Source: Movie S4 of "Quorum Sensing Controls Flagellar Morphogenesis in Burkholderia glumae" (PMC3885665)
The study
The authors work with Burkholderia glumae, a rod-shaped bacterium that causes rice panicle blight and, in the wild type (BGR1), carries polar flagella. They ask whether temperature (28°C or 37°C) and quorum sensing, which is cell-density signalling through the molecule C8-HSL, influence flagella and the movement of single cells.

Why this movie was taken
It is one of a set comparing wild type, quorum-sensing mutants and a mutant given C8-HSL. This one shows BGS2, a tofI::Ω mutant that lacks the enzyme making C8-HSL, with no C8-HSL added. Bacteria were grown for 20 h at 28°C on a 0.3% soft agar plate, taken from the O region (outer edge of the motility ring), and observed in LB broth. Single panel, phase contrast, 40× objective, no fluorescent marker; grey levels are optical contrast only. Original clips ran 30 s in total; the frame interval and the portion contained in this file are not stated. No clock or scale bar is visible.

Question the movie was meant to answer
How, if at all, do individual cells of this mutant from this region move, and what do their paths look like?

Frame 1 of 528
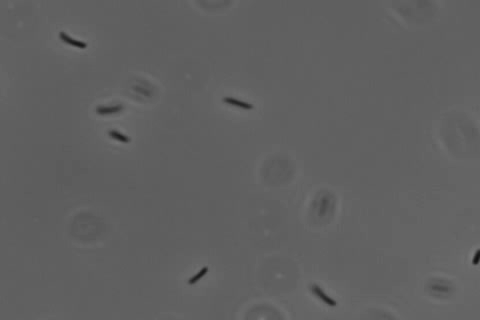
These are single *Burkholderia glumae* rods suspended in LB, and the question is whether each can swim without its own density signal. In the wild type, rotary motors driven by ions crossing the membrane turn helical polar flagella, and at this scale viscosity stops a cell almost at once when thrust ceases. In earlier work on this species, TofI makes C8-HSL, which binds TofR and switches on *qsmR*; QsmR then activates *flhDC*, the master genes for flagellum assembly. BGS2 lacks TofI and gets no C8-HSL here, so its paths test whether cells can build and run flagella without that input at 28°C. Cells from the ring's outer edge may be enriched for the best spreaders.

At this moment the cells are dispersed and point in many directions, with no clumps or chains to hinder swimming. Several straight or slightly curved rods are sharp, while others appear only as faint, ringed shapes because they lie above or below the focal plane, so the population occupies some depth of liquid. A few rods with one end blurred are probably tilted. Phase contrast does not resolve flagella, and one still cannot separate swimming from Brownian jiggling, drift or attachment to glass; sustained, independent paths would indicate working motors.

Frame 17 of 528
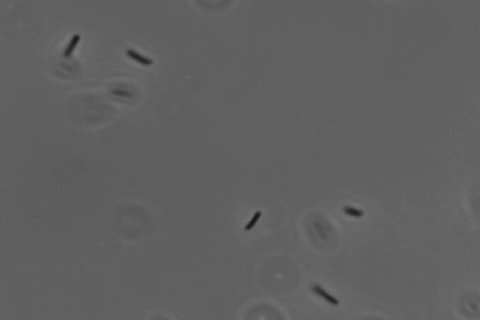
At least some of these signal-deficient cells are swimming. One rod travels roughly four body lengths along its own long axis, while another covers three to four on a different heading. A third, initially out of focus, crosses obliquely and sharpens as it reaches the focal plane. Their paths diverge, and a rod nearby stays put, probably stuck to the glass, so flow cannot explain the motion and Brownian jostling would not sustain it. Polar flagellar motors are the likely engine, which suggests that C8-HSL is not strictly required for working flagella under these conditions, although FlhDC activity is not measured.

The first swimmer slows briefly and swings its axis before continuing on much the same course, perhaps a momentary motor pause or a wobble. Near it, two rods tilt almost end-on and fade out of focus, moving in depth. The curved rod beyond them turns and foreshortens without getting anywhere, which could be tethering, weak thrust or Brownian rotation.

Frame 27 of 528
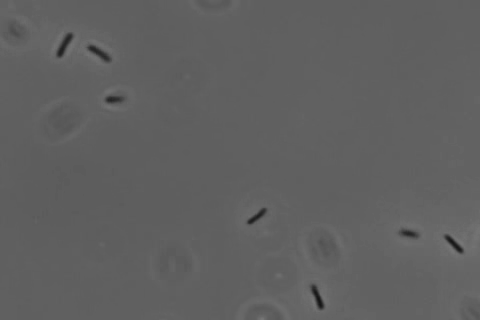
Swimming turns out to be common in this signal-deficient sample. One rod cruises steadily for about three body lengths along its long axis with almost no turning. A second enters the field and heads nearly the opposite way along its own axis, which again rules out bulk flow. Three blurred cells above or below the focal plane also travel in different directions, so motility is not confined to cells near one surface.

Two cells that were swimming a moment ago now stop. Near the field's upper corner, the first swimmer covers about one and a half body lengths, then halts and swings its axis in place. The second early swimmer stops almost at once and sits flat, in focus and hardly turning. A motor pause or the start of a reversal could do this; their next headings should help decide.

Other rods rock and reorient while hardly travelling, so any that are attached are held loosely rather than glued flat. Some look alternately curved and straight, as bent rods would if they rolled, perhaps counter-rotating against turning flagella, although Brownian rotation could contribute.

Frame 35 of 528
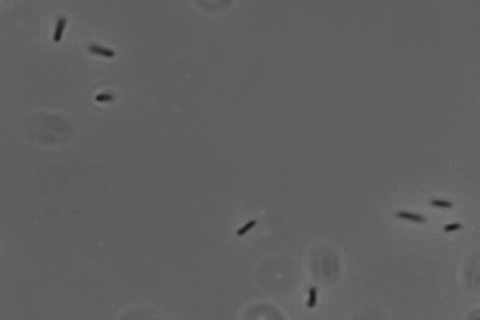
Three signal-deficient swimmers pass through the same patch of liquid, each under its own power. Two meet nearly head-on, slip by side by side and keep going in opposite directions, each covering about two body lengths. A third enters from beyond them and runs roughly parallel to one of the pair. No cells stick together or stop.

As they pass, one swimmer swings its axis and changes heading, while the other bends its path more gradually, so both tracks are arcs. A glancing touch or fluid pushed by each body could deflect them. However, the newcomer also bends in the same rotational sense without a close encounter. In other flagellated bacteria, drag from a nearby surface curves paths with a fixed handedness; that may contribute here, but these tracks are short.

One of the swimmers that had stopped now backs up slowly by about half a body length along its own axis. It stays flat and in focus throughout, so it has not flipped end for end, and its motors may have begun to drive it the other way. The distance is still short. Several other rods rock and tilt with little travel, suggesting weak thrust, loose attachment or Brownian motion.

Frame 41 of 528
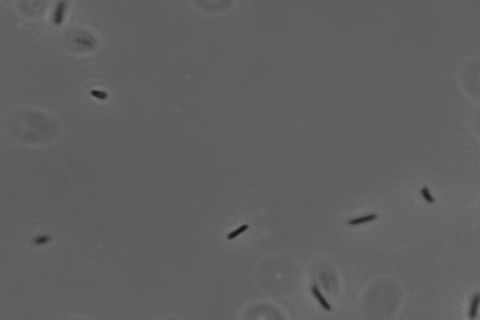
One of these signal-deficient swimmers now runs, stops and turns within a short distance. The smaller of the two cells heading the same way advances about one body length, slows to a stop, then quickly swings its axis by roughly 50° and shifts slightly back. That could be the start of a motor reversal; a pause with Brownian rotation or a brief surface contact is also possible, and its next heading should discriminate. It turns in the opposite sense to its two former companions, which keep bending the same way, so surface drag alone would not easily explain it.

Meanwhile a small rod enters and travels over two body lengths nearly straight. Near the corner, one swimmer leaves the focal plane as it moves, while at the far edge another sharpens into it, so cells trade depths freely.

A foreshortened rod tips flat and looks longer, which is not growth. One pole stays almost fixed while the other swings, favouring tethering for this cell.

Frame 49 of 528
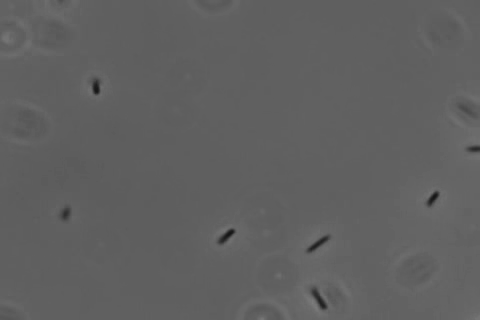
Another swimmer, slightly out of focus, shows that these cells do not always run smoothly. It travels nearly two body lengths, stops, briefly appears almost round as it tips toward end-on, then flattens with a steeper axis and begins moving off at an angle to its earlier course. A motor pause or brief reversal that lets the body reorient would fit, as would surface contact. It does not retrace its path, and its new heading has barely begun.

The rod that began backing up after its early run keeps doing so. It has now retreated about one and a half body lengths, with its axis still close to the line it swam in on and at roughly a third of its outward speed. Brownian motion would not hold one line for so long, so reversed flagellar drive is likely.

By contrast, the longest sharp rod keeps swimming for another one and a half to two body lengths, with its heading bending gradually. Two short rods swing through large angles with little net travel, which Brownian rotation, loose tethering or ineffective thrust could explain.

Several blurred cells also travel at other depths, so sustained swimming, interruption and probable reversal all occur without added C8-HSL.

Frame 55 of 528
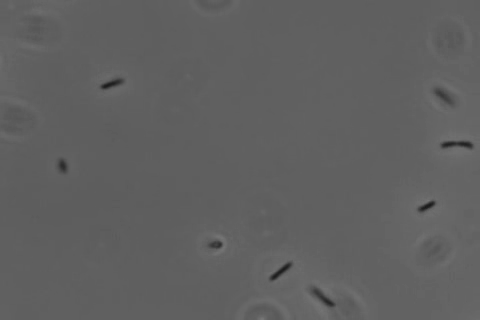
A joined pair of rods now swims into view, which suggests that cells without C8-HSL can travel while still attached after, or late in, division. The two halves, separated by a narrow waist, advance together roughly along their shared axis by a little under the pair's length. The joint stays nearly straight, then bends, so it is probably a septum or incompletely separated daughters, though end-to-end adhesion is possible. Which poles carry flagella cannot be seen.

The long rod keeps swimming another one and a half body lengths or so, while a short, foreshortened cell covers about two at a fairly even pace despite its swinging axis. An out-of-focus swimmer moves along its axis and sharpens.

The rod that has been backing up adds a further third to half of a length and then tips toward end-on, ending a retreat of nearly two lengths. Tilting out of the plane may be how it leaves its reversed run and gains a new heading. Elsewhere, one rod swings through nearly a right angle and tips flat, and a third rocks steep and then back, so that swing was not a lasting change of heading. The curved rod pivots with one pole almost fixed, again favouring tethering.

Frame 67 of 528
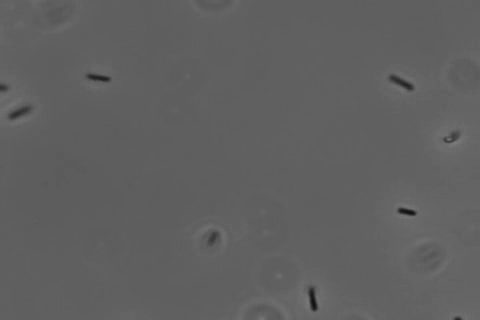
The joined pair now stops making headway and tumbles. It stays within about half its own length, turning mostly rightward through at least 180°, and ends tipped steeply out of the plane, still attached. Its waist looks nearly straight in some views and sharply kinked in others, so the joint is either flexible or a fixed bend seen from different sides. Brownian rotation slows steeply with length, yet the pair turns faster than the shorter single rods nearby and largely one way, so flagellar torque is probably involved. Thrust acting off-axis through the bend, or motors on the two halves opposing each other, could do this.

By contrast, a foreshortened single cell swims about four body lengths in a smooth arc, turning some 65° without stopping. The long rod leaves the field on a nearly straight course, and a cell rising into focus slows after a quick start.

The rod near the upper corner creeps forward a quarter length, then backs up about two-thirds of a body length roughly along its axis. This is a weaker reversal candidate than the earlier two-length retreat, because it is short and accompanied by axis wobble.

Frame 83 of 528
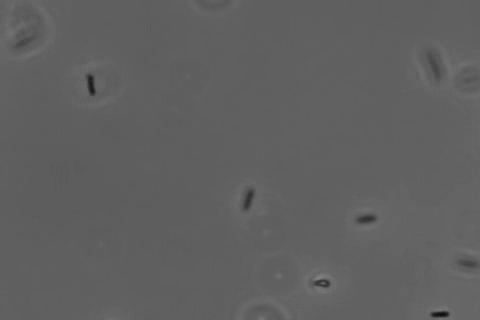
These signal-deficient cells reverse, stall and restart, so slow or stationary rods need not lack working flagella. The clearest case is the cell that had risen into focus and slowed. It stops, swings its axis by only about 30°, then runs back almost the way it came for about two and a half body lengths, faster than it arrived. It lies flat and sharp all through the turn, so it has not flipped and the end that trailed now leads. Polar motors that switch between pushing and pulling would do this.

The rod that backed up earlier lies down again from end-on and swims about two lengths on a curving path close to its first heading. A blurred cell at another depth holds its place for about half the interval, then abruptly swims away for about two body lengths, suggesting that its motor restarts or that a surface hold releases. The joined pair also flattens and makes headway out of the field, so its tumbling was temporary.

The corner rod does not follow up its short back-step: it stays put until it pivots nearly 90° about its middle. It turns just as an out-of-focus swimmer passes across it at another depth, so disturbed fluid may contribute, as may motor torque or Brownian rotation. Meanwhile, a short rod swims steadily for about two lengths.

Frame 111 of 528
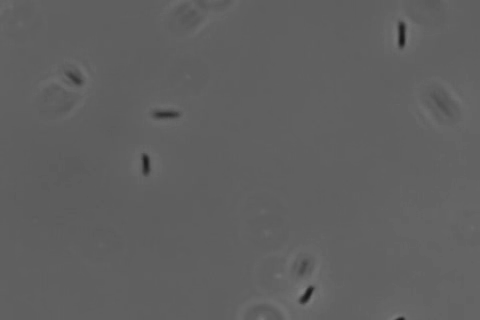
Three signal-deficient cells now swim in long arcs that all bend the same way. One rod covers about five body lengths and smoothly swings its heading by nearly 100°, and a second travels nearly four lengths and turns about 70° as it slips out of focus. A third enters the field and runs roughly seven lengths, with a gentler bend. None stops or visibly touches another cell, and because their headings differ, a shared current cannot account for the arcs. The common handedness strengthens the surface explanation raised earlier: near glass, a rotating flagellum and its counter-rotating body drag sideways in opposite directions, steering the cell. The defocusing swimmer's distance from glass is unknown, so a bent body or off-axis flagellum remains possible.

The curved rod that has stayed near one spot tips up and then sweeps its free end through roughly 160° in the opposite sense, while its other pole remains almost still. It pauses midway and briefly stands up again, so the sweep is uneven. This again points to one-pole attachment; motor torque could help drive it, but Brownian rotation is not excluded. Another rod tips end-on and flattens with little travel, while a new one enters swimming.

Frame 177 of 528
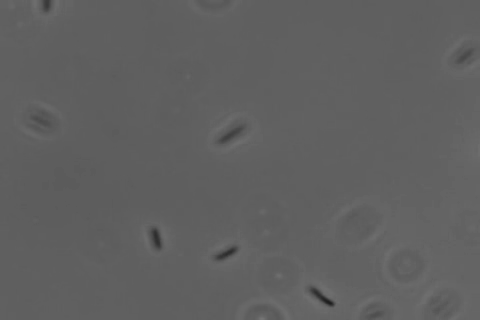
One signal-deficient cell now makes an unbroken U-turn: over roughly 12 body lengths, its heading swings about 200°, with the body aligned along the path throughout. A motor that keeps pushing while drag or thrust is asymmetric would produce this arc without a reversal. The fastest swimmer also turns left as it leaves, while another crosses about seven lengths almost straight. Two cells rising into focus bend rightward instead, so handedness is not uniform. Surface steering can still apply, because drag acts oppositely if cells swim above or below the glass they are near, but their heights are unknown and crooked bodies or flagella remain possible.

The curved rod stands nearly end-on, then falls flat and rocks within half a length, favouring one-pole attachment. A small rod creeps up beside it, and a blurred cell later moves away. This may be the same cell reversing after contact, though its identity is uncertain. They do not stay joined.

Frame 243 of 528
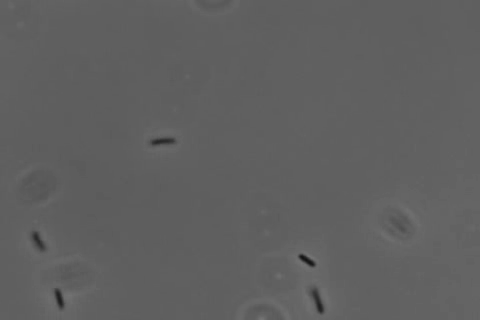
A short signal-deficient rod now turns back by swinging its whole body round. It rises into focus on a steady run of about three and a half body lengths, stops, tips partly out of the plane and rotates through about 180° within some ten frames, then swims back about one and a half lengths. Because the body flips end for end, the same pole probably still leads, so its motors need not have switched between pushing and pulling. A sideways kick from the flagella would fit, as in other polar swimmers that flick to reorient (PMC4640873); surface contact remains possible.

The cell that made the U-turn swings on through its leftward arc and stalls just after a faster swimmer passes within about one length. It shifts slightly back, then resumes much the same course, so a pause or hydrodynamic disturbance fits. The faster cell covers some 18 lengths, at first with gentle bends and then through a leftward turn of about 90°. Two others hold nearly straight courses while leaving the focal plane.

The curved rod keeps one pole nearly fixed while the other sweeps back and forth. This strengthens the case for one-pole attachment, but its rocking need not be motor-driven.

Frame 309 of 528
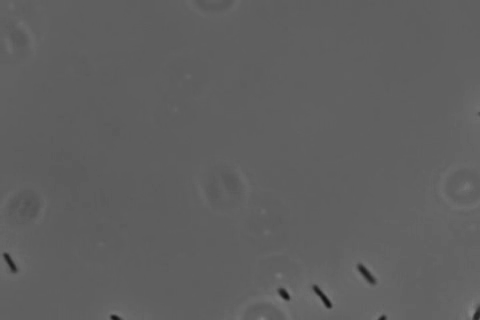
The short rod near the curved cell turns back again, this time without flipping, which makes motor switching likely. It moves roughly one and a half lengths forward, stops, and then retreats more than two lengths at over twice its forward speed. Its body lies flat and keeps almost the same axis through the turn, so the end that trailed now leads. Only afterwards does it blur and tip end-on as it changes depth.

Not every interruption is a reversal. A blurred cell at another depth creeps while its axis swings, then accelerates away, so the stall probably ended with motors pushing steadily again or with release from a surface.

Most signal-deficient cells still run without stopping. One probably covers about ten lengths in a left-bending arc of some 50°, a second drops almost straight past the curved rod at about twice the speed of a third, which bends gently left. Speed thus varies between neighbours.

The curved rod swings flat about one nearly fixed pole and shows a slight mid-cell waist, so its bend may lie at a forming septum.

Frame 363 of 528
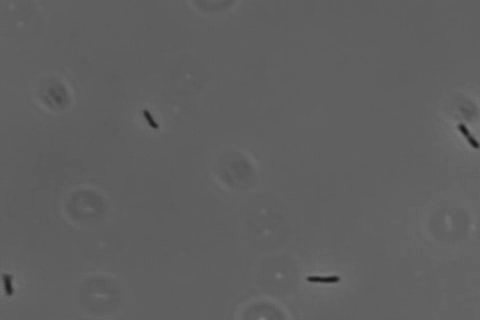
One signal-deficient cell slows sharply in mid-run and recovers without reversing. It swims up past the centre for about eight body lengths, drops to about a third of its earlier speed, then picks up again on nearly the same course. As it slows, its axis starts to rock by some 40 to 50° to one side and back, and it keeps rocking as it speeds up. Thrust that has become weaker and pushes off-axis would fit, as would repeated brief contact with the glass.

A short rod slips past the curved cell and leaves fast and nearly straight; it is probably the one that turned back twice, which had hung end-on nearby. A blurred cell runs steadily on another heading. Another rod probably swims out of focus, then nearly stops, so swimming and stalling coexist at other depths too. Near the edge, a rod advances over a length, then rocks both ways without a lasting heading.

The curved rod sweeps about 60° around one pole, which slips only late, so attachment looks loose. Lying flat, it is over half again as long as its neighbours and keeps its mid-cell waist, strengthening the case for a late-dividing cell.

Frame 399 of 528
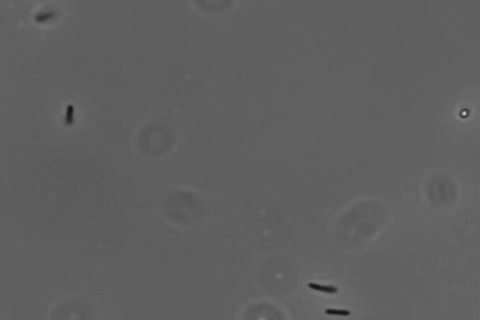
A joined pair enters and shows that two attached bodies can reorient and then swim effectively. It advances about one pair-length, swings its axis leftward through roughly 100° while its joint looks sharply kinked, then runs about four lengths along the new axis and sinks out of focus. Thrust pushing off-axis through the bend could turn the pair until its motors realign, although surface contact remains possible. Whether this is the earlier tumbling pair is unknown.

A blurred swimmer crosses five or six body lengths almost straight, while two newcomers swim in on different headings. The rod at the edge moves in slightly, swings its axis, then withdraws along it and leaves, a weak reversal candidate. Other rods turn with little travel: one swings and loses focus, another slowly rises and flattens, and a third tips end-on.

The curved rod still rocks about one pole. Its free end lifts from focus as a newcomer passes, but similar rocking beforehand argues against assigning that cause.

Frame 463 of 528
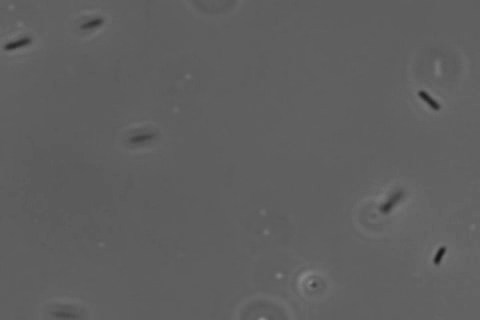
The curved rod now gives the strongest evidence yet for one-pole attachment. It sweeps sideways, stands end-on, tips down on a new bearing and stands up again, while one pole stays almost in place. A pivot at that pole explains this range; because the rocking has no steady rotation, flagellar torque is possible but not required. Its late blur may mean the cell is lifting, but it has not clearly let go.

An untethered signal-deficient cell reverses at the edge of the field. It arcs rightward for about three body lengths until only its trailing end is in view, then backs inward along nearly the same axis, about four times faster and almost straight. That end never disappears, so this is one cell and the end that trailed now leads. The speed difference may mean that its flagella push and pull unequally, or wrap around the body in one mode, as in *Pseudomonas putida* (PMC5711944). A rod that began end-on falls flat and creeps only about one and a half lengths.

The joined pair, too blurred to show its waist, remains recognisable as the longer of two blurred cells that overlap and separate without sticking. It advances almost three of its lengths, then comes back about two along nearly the same line. It tilts at the turn, so a hidden flip is possible; motors on its two halves winning in turn would also do it.

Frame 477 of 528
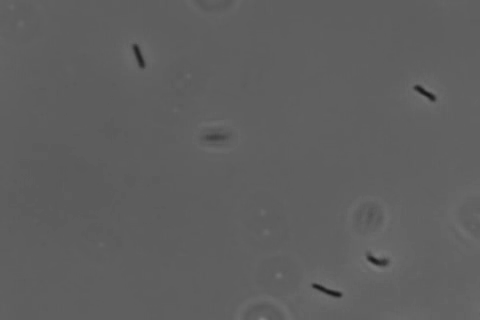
The joined pair bends and turns leftward again, strengthening the idea that its joint steers it. Returning to focus with a clear waist, it is probably the pair that made the earlier leftward turn, because the longer blurred body could be followed in between. It advances one to two of its lengths, stalls, kinks sharply at the waist, swings leftward by roughly 110° and begins moving on the new bearing. Off-axis thrust through a flexible joint is the likely cause, though its nearness to glass is unknown.

Single signal-deficient cells also turn smoothly: one arcs left and exits, while another bends right through nearly a right angle without stopping. Two others run nearly straight, one passing through the focal plane and out of it again. A rod near the edge only rocks.

The curved rod did not let go, despite its earlier blur. It falls flat and sweeps some 50° about a pole that stays where it stood end-on, its waist still visible.

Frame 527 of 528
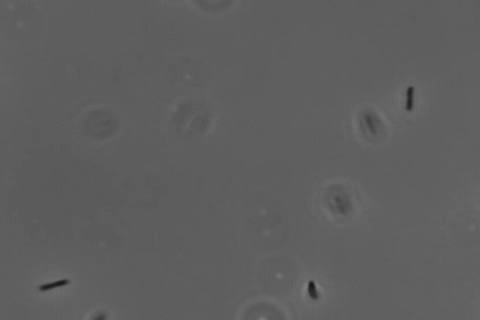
The joined pair spins one way before it manages to swim off. Its leftward swing continues through more than a full turn while the waist flexes and the pair strays only about one and a half of its lengths. Brownian rotation would wander both ways, so off-axis flagellar thrust through the bent joint is the likely drive. The pair then straightens and runs nearly three lengths along its axis out of the field, again linking bending with turning and a straight body with progress.

The curved rod tips up briefly as a long rod swims close beside it, lies flat again, sweeps some 45° and tips once more, with the same pole fixed. Fluid pushed by the passing cell may have helped, but loose one-pole tethering remains the best reading to the end. Near the edge, an upper rod rotates leftward by roughly 170° with little travel, which suggests motor torque or attachment, though Brownian rotation could contribute. One neighbour swims nearly straight for about four lengths and leaves focus; a faster newcomer covers about ten, bending gently left.

Overall, cells without added C8-HSL run straight, arc, stall and sometimes reverse. Working flagella are therefore likely without this signal at 28°C, but this clip alone cannot show whether they match wild type in number or speed.

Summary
*Burkholderia glumae* swims when ion-driven motors turn helical polar flagella. In earlier work, TofI makes C8-HSL, which acts through TofR and QsmR to switch on *flhDC*, the flagellar master genes. BGS2 cells lack TofI and receive no C8-HSL here, yet many swim. The frame interval is unknown, so times are frame numbers.

By frame 17, rods travel along their own axes on diverging courses beside a rod that stays put, which rules out bulk flow. One swimmer stops at about frame 19, backs up nearly two body lengths by frame 53, tips end-on, then swims on; another reverses cleanly at frames 67–70. Long arcs appear by frames 111 and 177, including a U-turn of about 200°, while other cells run nearly straight. A short rod turns back once by flipping its body (frames 222–233) and once without flipping (about frame 257), and a cell at the field edge reverses at about frame 442. Joined pairs swim, tumble, or turn while kinked (frames 55–83, 399–527). One curved rod remains in place throughout, rocking and tipping about one pole, probably loosely tethered. Swimmers repeatedly enter and leave the focal plane, so new arrivals continually replace those followed earlier.

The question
The movie answers clearly that individual cells of this mutant swim. Independent, axis-aligned runs in frames 17–27, 111–177 and 243–309 show it, and working flagella are the likely cause, although phase contrast does not resolve them. In other work at 28°C, BGS2 forms pellicles like wild type, and pellicles need functional flagella (PMC6978641). Two companion clips support this reading: in-focus wild-type cells from the same region (Movie S1) travel in a similar share of measurements (about half, as here), whereas BGS2 at 37°C (Movie S6) only rocks and tips, with no cell swimming. Rocking or tipping alone is therefore not evidence of a working motor.

Paths range from nearly straight to smooth leftward or rightward arcs, with stalls, abrupt turns, body flips and reversals. Swimmers leave the field or focus, so few tracks are complete. Without a scale or frame interval, absolute speed is unknown, and single clips cannot give a reliable difference in speed from wild type or show what C8-HSL adds.

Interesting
First, several single cells reverse without flipping (frames 27–53, 67–83, 257–268 and 442–463), so motors probably switch between pushing and pulling. Confidence is fairly high, because the bodies stay in view or flat at the turn. The two directions often differ in speed by two- to fourfold. Unequal pushing and pulling, surface drag or flagella wrapped around the body, a slow mode in *Pseudomonas putida* (PMC5711944), could cause this. High-speed imaging of labelled flagella, or a *cheY* mutant, would test it.

Second, joined pairs turn while kinked and run when straight. One pair, probably the same from frame 363 to 516, turns leftward at about frame 370, moves back and forth while blurred, then spins leftward through more than a full turn before swimming off. Off-axis thrust through a flexible division joint may steer it, and opposing motors on the two halves may explain the back-and-forth. Confidence is moderate. Membrane and flagellar stains with fast imaging would show the septum, which poles carry flagella, and whether bending precedes turning.

Third, the curved rod pivots about one pole from early on to frame 527 and shows a mid-cell waist (frame 363). It may be a dividing cell held by a flagellum or polar adhesin. One-pole attachment is likely; its cause and the division stage are uncertain. Longer imaging with a septum stain, non-flagellated and paralysed-motor mutants, and passivated glass would separate these.

